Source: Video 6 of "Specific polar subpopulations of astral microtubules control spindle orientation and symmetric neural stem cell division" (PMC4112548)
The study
The authors image dividing progenitors in the developing mouse neocortex, and ask how astral microtubules relate to spindle orientation and to symmetric or asymmetric division. They also use very low doses of microtubule drugs.

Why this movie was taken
It is a solvent-only (DMSO) control for slices given 25 pM taxol. It shows one apical progenitor, a stem cell that divides at the ventricular surface, in an organotypic coronal slice of dorsolateral telencephalon from an E14.5 Tis21::GFP mouse. The cell was classed as neurogenic because it expresses Tis21::GFP. The frames are a single greyscale panel, which the caption indicates is DNA (vital dye Hoechst 33342); neighbouring nuclei are also stained. The chromosome plate is used as a readout of spindle orientation. Frames are 1.5 min apart; the caption gives 10.5 min in total, though 7 frames span 9 min between first and last. No clock, labels or scale bar are visible in the frames supplied.

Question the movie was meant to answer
How does the orientation of the chromosome plate behave over time up to anaphase onset in an untreated neurogenic progenitor?

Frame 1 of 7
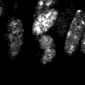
Apical progenitors span the neocortical ventricular zone. Their nuclei migrate apically before division, so mitosis takes place at the ventricle. The cell rounds up, and a bipolar spindle gathers the chromosomes into a plate perpendicular to its axis. Astral microtubules link the spindle poles to the cortex, where dynein-based pulling can turn or hold the spindle. Because the apical domain of these cells is small, an oblique spindle can let the cleavage plane miss it (PMC8566538). Tis21::GFP identifies this progenitor as neurogenic, but only DNA is shown here. As a DMSO control, it gives the normal plate behaviour against which 25 pM taxol can be judged.

The progenitor is probably in late prometaphase or early metaphase, its chromosomes gathered into an upright but kinked mass with no separating chromatid sets. This is the dimmer, smoother chromatin at the apical side of the central column: it lacks bright foci, has an irregular outline and sits in a broad nucleus-free space, as the cytoplasm of a rounded mitotic cell would appear. It is about twice as long as wide, so the plate is either not fully aligned or seen partly face-on. The brighter oblique body just basal to it has a smooth oval outline and foci like mouse chromocentres, so it is more likely an interphase nucleus, as are the elongated flanking nuclei, whose long axes indicate the approximate apicobasal direction. The ventricular surface itself is unstained, so one frame cannot establish spindle angle or rotation.

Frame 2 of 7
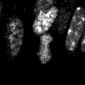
The progenitor is probably finishing chromosome alignment, with no chromatid separation yet. Its plate, in the nucleus-free space apical to the bright nucleus, changes over 1.5 min from a kinked mass to a straighter, tighter bar: its length is unchanged, while its width falls by about 13% and its mean Hoechst signal rises by about 15%. Kinetochore microtubules and chromosome motors could be drawing the last chromosomes into one plane, although a small focus change or roll of the plate could also contribute. The bright nucleus keeps its outline and chromocentre-like foci, which supports its interphase assignment.

The bar now lies within about 10° of the long axes of the flanking nuclei. If those mark the apicobasal axis, the spindle is close to parallel with the ventricular surface. The overall lean has changed by roughly 7-13°, but the kink made the first angle uncertain, so this is not clear evidence that the whole spindle rotated.

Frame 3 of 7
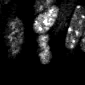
The progenitor is still before anaphase, and its plate has turned slightly, by about 8-10° in 1.5 min. The apical-side end stays almost fixed while the end touching the bright nucleus shifts sideways by about a twelfth of the plate's length, so the bar now leans slightly the other way from apicobasal. A brief imbalance of dynein pulling on the astral microtubules could rock the spindle this much, although chromosomes shifting along the spindle at one end would look similar. The flanking nuclei hold their angles, so the turn does not come from rotation of the whole field.

The plate remains compact: it is slightly narrower and brighter than before, and it keeps only a shallow waist, with none of the large kink it began with. Alignment therefore seems to have been kept while the orientation changed. A small change of depth cannot be excluded, since neighbouring nuclei also change texture. The bright nucleus still shows chromocentre-like foci.

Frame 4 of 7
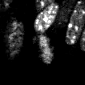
The progenitor remains before anaphase, and its plate tilts about 8° further in the same direction as in the previous interval. This time the apical-side end swings sideways while the end beside the bright nucleus stays in place. The bar now leans about 12°, away from the long axes of the flanking nuclei, and its waist has gone. Two successive turns of similar size suggest a small spindle rotation lasting at least 3 min, as a sustained imbalance of astral pulling at the two poles could produce. Since a different end moved each time, chromosomes shifting locally, or a roll of the plate in depth, remain possible.

The plate's length, width and signal are unchanged, so the chromosomes stay aligned as it turns. Ragged edges suggest chromosome arms extending from the plate. A faint spot beside its basal-side end could be an unaligned chromosome, but may equally be out-of-focus chromatin.

The flanking nucleus with bright chromocentres has moved basally, the bright central nucleus less so, and the other flanking nucleus hardly at all. That unequal movement could include interphase nuclear migration or local tissue displacement, but a simple rotation of the whole field would not explain the plate's tilt.

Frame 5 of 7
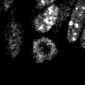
The progenitor has most likely just entered anaphase, with its sister chromatids beginning to part along the spindle. The single bar has become two walls about half a plate length apart, on either side of an almost unstained centre, and still joined by chromatin at the basal side and weakly at the apical side. Loss of cohesion lets kinetochore microtubules draw the sets apart, and trailing arms or parts of the sets above or below the focal plane could close the outline into a ring. The total Hoechst signal equals that of the previous plate, as expected if the same chromatin has been divided between two walls. Another DMSO control from this study passes through a similar pair of walls, fainter at its bridges, just before the sets separate fully.

The alternative is that the whole spindle swung by nearly 90° and turned a hollow plate face-on. The bright basal rim, close in strength to the walls, keeps this open. It would require a far larger turn in 1.5 min than the 8-10° steps seen so far. One flanking nucleus dims by about a third, so the depth has probably shifted too, which makes the shape of the ring less certain.

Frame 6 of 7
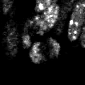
The progenitor is in anaphase, with its sister chromatid sets moving apart roughly parallel to the ventricular surface. Two separate chromatin masses now flank a clear gap, and the basal bridge that closed the ring is gone. Their centres are about 0.6 of the former plate length apart, slightly more than the walls of the ring were, which supports the ring as an earlier stage of the same split. Kinetochore-microtubule shortening and spindle elongation would drive this movement. Together the sets hold about as much Hoechst signal as the metaphase plate.

The line joining them is tilted about 17°, with one set lying more basally. That is close to the axis expected from the last metaphase plate, which leaned about 12°, and predicts a cleavage plane within about 20° of the presumed apicobasal axis. The sets are nearly parallel to each other. The more basal set shows only about half the signal of the other, probably because part of it lies outside the focal plane. The bright nucleus has also changed outline, and a new dense clump with a faint arc of chromatin appears beside the more apical set. It belongs to a neighbouring cell, whose cycle phase cannot be judged yet. Movement in depth is therefore likely.

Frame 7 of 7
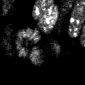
The progenitor has most likely continued through anaphase, its two chromatid sets still lying apart on an axis about 20° from parallel with the presumed ventricular surface. Their centres are now about 0.7 of the metaphase plate's length apart, against 0.6 before. That increase is small and uncertain, because the more basal set has lost about two-thirds of its signal and the other about a third, probably by leaving the focal plane. The set nearer the neighbouring chromatin is rounder. The persistent split supports anaphase, and its axis is within about 10° of the one the last metaphase plate predicted. The pre-anaphase changes were therefore probably modest turning, as expected if astral pulling balances across the cortex.

Beside it, a second cell is probably in mitosis: rod-like condensed chromosomes form an open ring around a dark centre. In cultured human cells, chromosomes surround the nascent spindle in a prometaphase rosette and then an equatorial ring (PMC5832872), so this centre may hold a spindle, but that is a guess. Part of the figure was already visible as a clump and a faint arc, and its signal has about doubled, so it probably moved into focus rather than condensing within 1.5 min.

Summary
In the neocortex, apical progenitors divide at the ventricle. Spindle microtubules hold the chromosomes in a plate perpendicular to the spindle, and astral microtubules, with cortical dynein, can turn or steady it. At 0 min the progenitor was already in mitosis, with its chromatin in a kinked upright mass near the presumed ventricular side. By 1.5 min this had straightened and tightened into a plate, which stayed compact. The plate then turned about 8-10° by 3 min and about 8° further in the same direction by 4.5 min, pivoting first on its apical-side and then on its basal-side end. It stayed roughly apicobasal, implying a spindle near parallel with the ventricle. At 6 min the chromatin formed two walls joined into a ring, most likely early anaphase, although a turned hollow plate remains possible. By 7.5 min two sets flanked a clear gap, and at 9 min they were still apart, both fading, probably out of focus. The progenitor therefore most likely began dividing along an axis tilted about 17-20° from the presumed ventricular surface, predicting a cleavage plane near vertical.

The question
The movie answers it partly. Before anaphase, the plate in this neurogenic progenitor keeps a near-apicobasal orientation but does not stand still: between frames 2 and 4 it goes from leaning about 4° one way to about 12° the other. The change from frame 1 to 2 is harder to score because the chromatin was kinked. Frames 6 and 7 fit this course, because the chromatid sets lie apart on an axis within about 10° of the one the last plate predicted. Anaphase most likely began between frames 4 and 5, and at the latest by frame 6. One optical plane cannot exclude rotation in depth, and the unstained ventricular surface limits absolute angles. Seven frames of one control cell cannot show typical variability, a taxol effect or daughter fate.

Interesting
1. The tilt built up over frames 2 to 4 seems to carry into anaphase: the plate ends leaning about 12°, and the axis joining the sets is tilted about 17-20° in the matching direction. Late turning, rather than the average metaphase orientation, may therefore help set the division axis. Confidence is low to moderate, given the depth changes. Faster 3D imaging with pole and apical-membrane markers could test it.

2. The flanking interphase nucleus with bright chromocentres moves basally throughout, by about half a plate length in 9 min, whereas the bright central nucleus moves less and the other flanking nucleus hardly moves before it fades. This could be interkinetic migration or passive displacement by neighbours, both proposed for basalward movement (PMC4309187). The unequal motion is fairly certain; its cause is not. Membrane labelling, a cell-cycle reporter and acute motor or myosin inhibition could separate these.

3. A neighbouring cell shows rod-like chromosomes in an open ring in frame 7. In cultured human cells, prometaphase chromosomes can encircle the forming spindle (PMC5832872). Mitosis is likely, but the spindle inside is a guess. Tubulin and kinetochore labels would test it, and mapping many mitoses would show whether such pairing exceeds chance.

